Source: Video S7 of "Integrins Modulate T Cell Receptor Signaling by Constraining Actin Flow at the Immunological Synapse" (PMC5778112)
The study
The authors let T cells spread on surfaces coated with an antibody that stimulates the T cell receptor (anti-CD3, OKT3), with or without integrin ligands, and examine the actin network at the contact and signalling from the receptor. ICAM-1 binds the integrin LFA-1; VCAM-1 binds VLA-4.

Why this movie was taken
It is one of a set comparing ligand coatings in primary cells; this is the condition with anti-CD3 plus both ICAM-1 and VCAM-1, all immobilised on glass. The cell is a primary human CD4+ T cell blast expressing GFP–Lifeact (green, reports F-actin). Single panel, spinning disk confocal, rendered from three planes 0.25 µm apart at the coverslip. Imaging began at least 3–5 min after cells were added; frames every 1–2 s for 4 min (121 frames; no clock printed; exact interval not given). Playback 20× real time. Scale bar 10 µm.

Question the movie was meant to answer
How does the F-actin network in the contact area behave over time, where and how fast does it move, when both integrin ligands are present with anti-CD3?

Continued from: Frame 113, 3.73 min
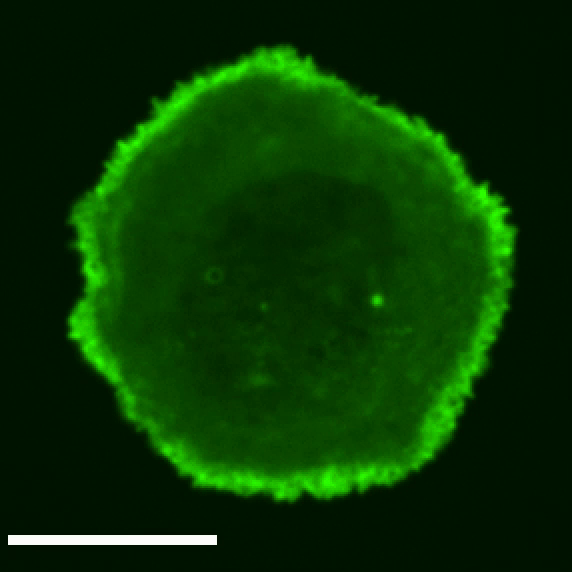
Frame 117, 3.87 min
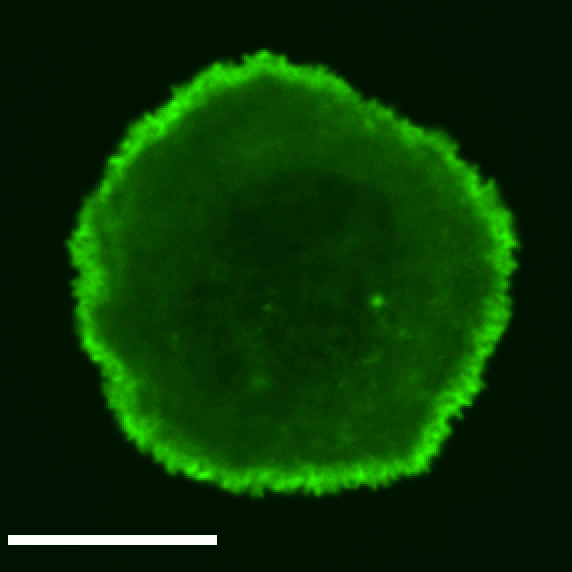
The T cell fills two hollows on its left side and then starts to draw back its lower right flank, so its spread area again changes little. The lower left edge, concave at 3.73 min, starts to bulge by 3.77 min and carries a small curled actin loop by 3.80 min. The bulge then thickens and merges into a smooth, rounded band by 3.87 min, nearly 1 µm farther out. Renewed Arp2/3-driven assembly probably drives this, with a ruffle folding into the band. The dent above it fills by 3.83 min as its lower flank draws back slightly, so both local growth and sideways redistribution contribute. At the lower right, the flank pushes out a further 0.3 µm until 3.80 min, then falls back by about half a micrometre.

The strand behind that dent creeps inward by about 0.2 µm by 3.80 min, then stalls and fades. As in earlier cycles, the bundle does not follow the advancing rim, which fits slow retrograde flow on a partly anchored network, followed by local disassembly.

Inside, the actin ring is almost gone by 3.87 min after roughly 20 s, while the bright focus stays fixed.

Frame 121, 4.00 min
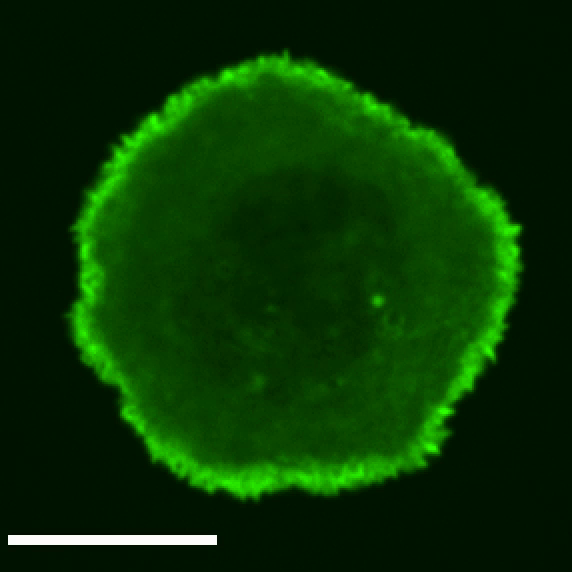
The T cell passes protrusion along its left and lower rim as the movie ends, so recovery there is again local and brief. The lower left bulge thins from 3.90 min. By 4.00 min the edge there has fallen back by about 0.7 µm, while a thick actin band has built up several micrometres farther along at the bottom. On the left, a new bulge appears by 3.93 min below a reopened dent, then broadens downward. Both shifts fit Arp2/3-driven assembly waning in one stretch and rising in the next, although sliding membrane folds remain possible. The upper right hollow also refills.

Beside the fixed bright focus, an actin ring just under 1 µm wide appears by 3.90 min and persists faintly, probably another transient vesicle or membrane pit.

Over the 4 min, the cell kept its spread area while renewing actin mainly at the rim. Bundles behind the lamellipodium crept inward, commonly at about 20–60 nm/s, and usually faded about 2.5 µm inside the margin, with no streaming seen through the interior. That fits retrograde flow slowed by integrins, but attributing the slowness to them needs many cells and the ligand-free comparison.

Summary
This CD4+ T cell blast is already spread on anti-CD3, ICAM-1 and VCAM-1 at 0.00 min and holds a contact about 21 µm across for 4 min, its area varying by only about 2%. T cell receptor signalling is known to drive Arp2/3-dependent assembly at the edge, and GFP–Lifeact shows F-actin concentrated in a 1–2 µm peripheral lamellipodium around an actin-poor centre. The cell renews this band in local bursts. Segments a few micrometres long fall back by about 0.5–1 µm and refill within seconds to tens of seconds, as at the upper left (0.97–1.13 and 1.73–1.83 min) and repeatedly on the left (0.73, 1.20, 1.53, 3.07 and 3.57 min). Losses and gains balance, so spread area changes little. Behind the rim, filaments gather into short arcs, clearest at 0.80 min, which creep inward and usually fade about 2.5 µm inside the margin, probably after network compaction or myosin II bundling. Small foci and rings form in the interior. The darker centre, smooth-edged from about 2.5 min, is probably partly nucleus.

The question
The movie shows where the network moves and gives an approximate speed. F-actin turns over mainly in the peripheral lamellipodium, whose edge advances and retreats by 0.5–1 µm in its strongest bursts, at 0.1–0.2 µm/s; typical edge movement is slower, about 0.02–0.03 µm/s. Behind the edge, bundles flow inward. Arcs at 0.43–0.90, 2.03–2.33 and 2.47–2.77 min move 0.5–0.9 µm at roughly 40–50 nm/s, and most of the arcs that could be followed well lie between 20 and 60 nm/s, assuming 2 s per frame. Inward movement is clear in the outer 3 µm and nearly undetectable beyond 4 µm, so flow here is slow and short-range. Texture within the bright band also moves mainly inward, but rapid edge flashes prevent a firm speed there. In the matching movie of one primary cell on anti-CD3 alone, actin flows inward over at least 6 µm, at very roughly 60–100 nm/s. That contrast fits earlier work in which engaging LFA-1 or VLA-4 slowed actin flow through the talin and vinculin clutch (PMC6156151). With one cell per condition, it supports integrin drag but cannot establish it.

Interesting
First, the left edge fails and refills at least seven times near the same place. Other stretches cycle too, some as often, but the left has the largest swings. Local adhesion or ligand may be weak there, or assembly may be excitable. I am confident of the recurrence, not the cause. Imaging Lifeact with labelled LFA-1, VLA-4 and Arp2/3 would separate these.

Second, some bulges travel 1–3 µm along the rim, in opposite senses at different times: toward the top at 0.13–0.20 and 1.90–2.00 min, and the other way from the upper left at 0.97–1.10 min. This suggests lateral assembly waves and argues against whole-cell rotation, though sliding ruffles are possible and other bulges simply rise and collapse in place; confidence is moderate. Edge-velocity maps with a WAVE complex marker, plus Arp2/3 inhibition, would test it.

Third, one bright interior focus lasts all 4 min, while actin rings up to about 1 µm wide come and go, some within 10 s. The focus shifts only about 0.4 µm, roughly with its neighbours, suggesting whole-cell or stage drift. It could be a stable protrusion or centrosome-associated actin, and the rings vesicles or membrane pits; confidence is low. Membrane dye, centrosome and endocytic markers, and full z-stacks would help.

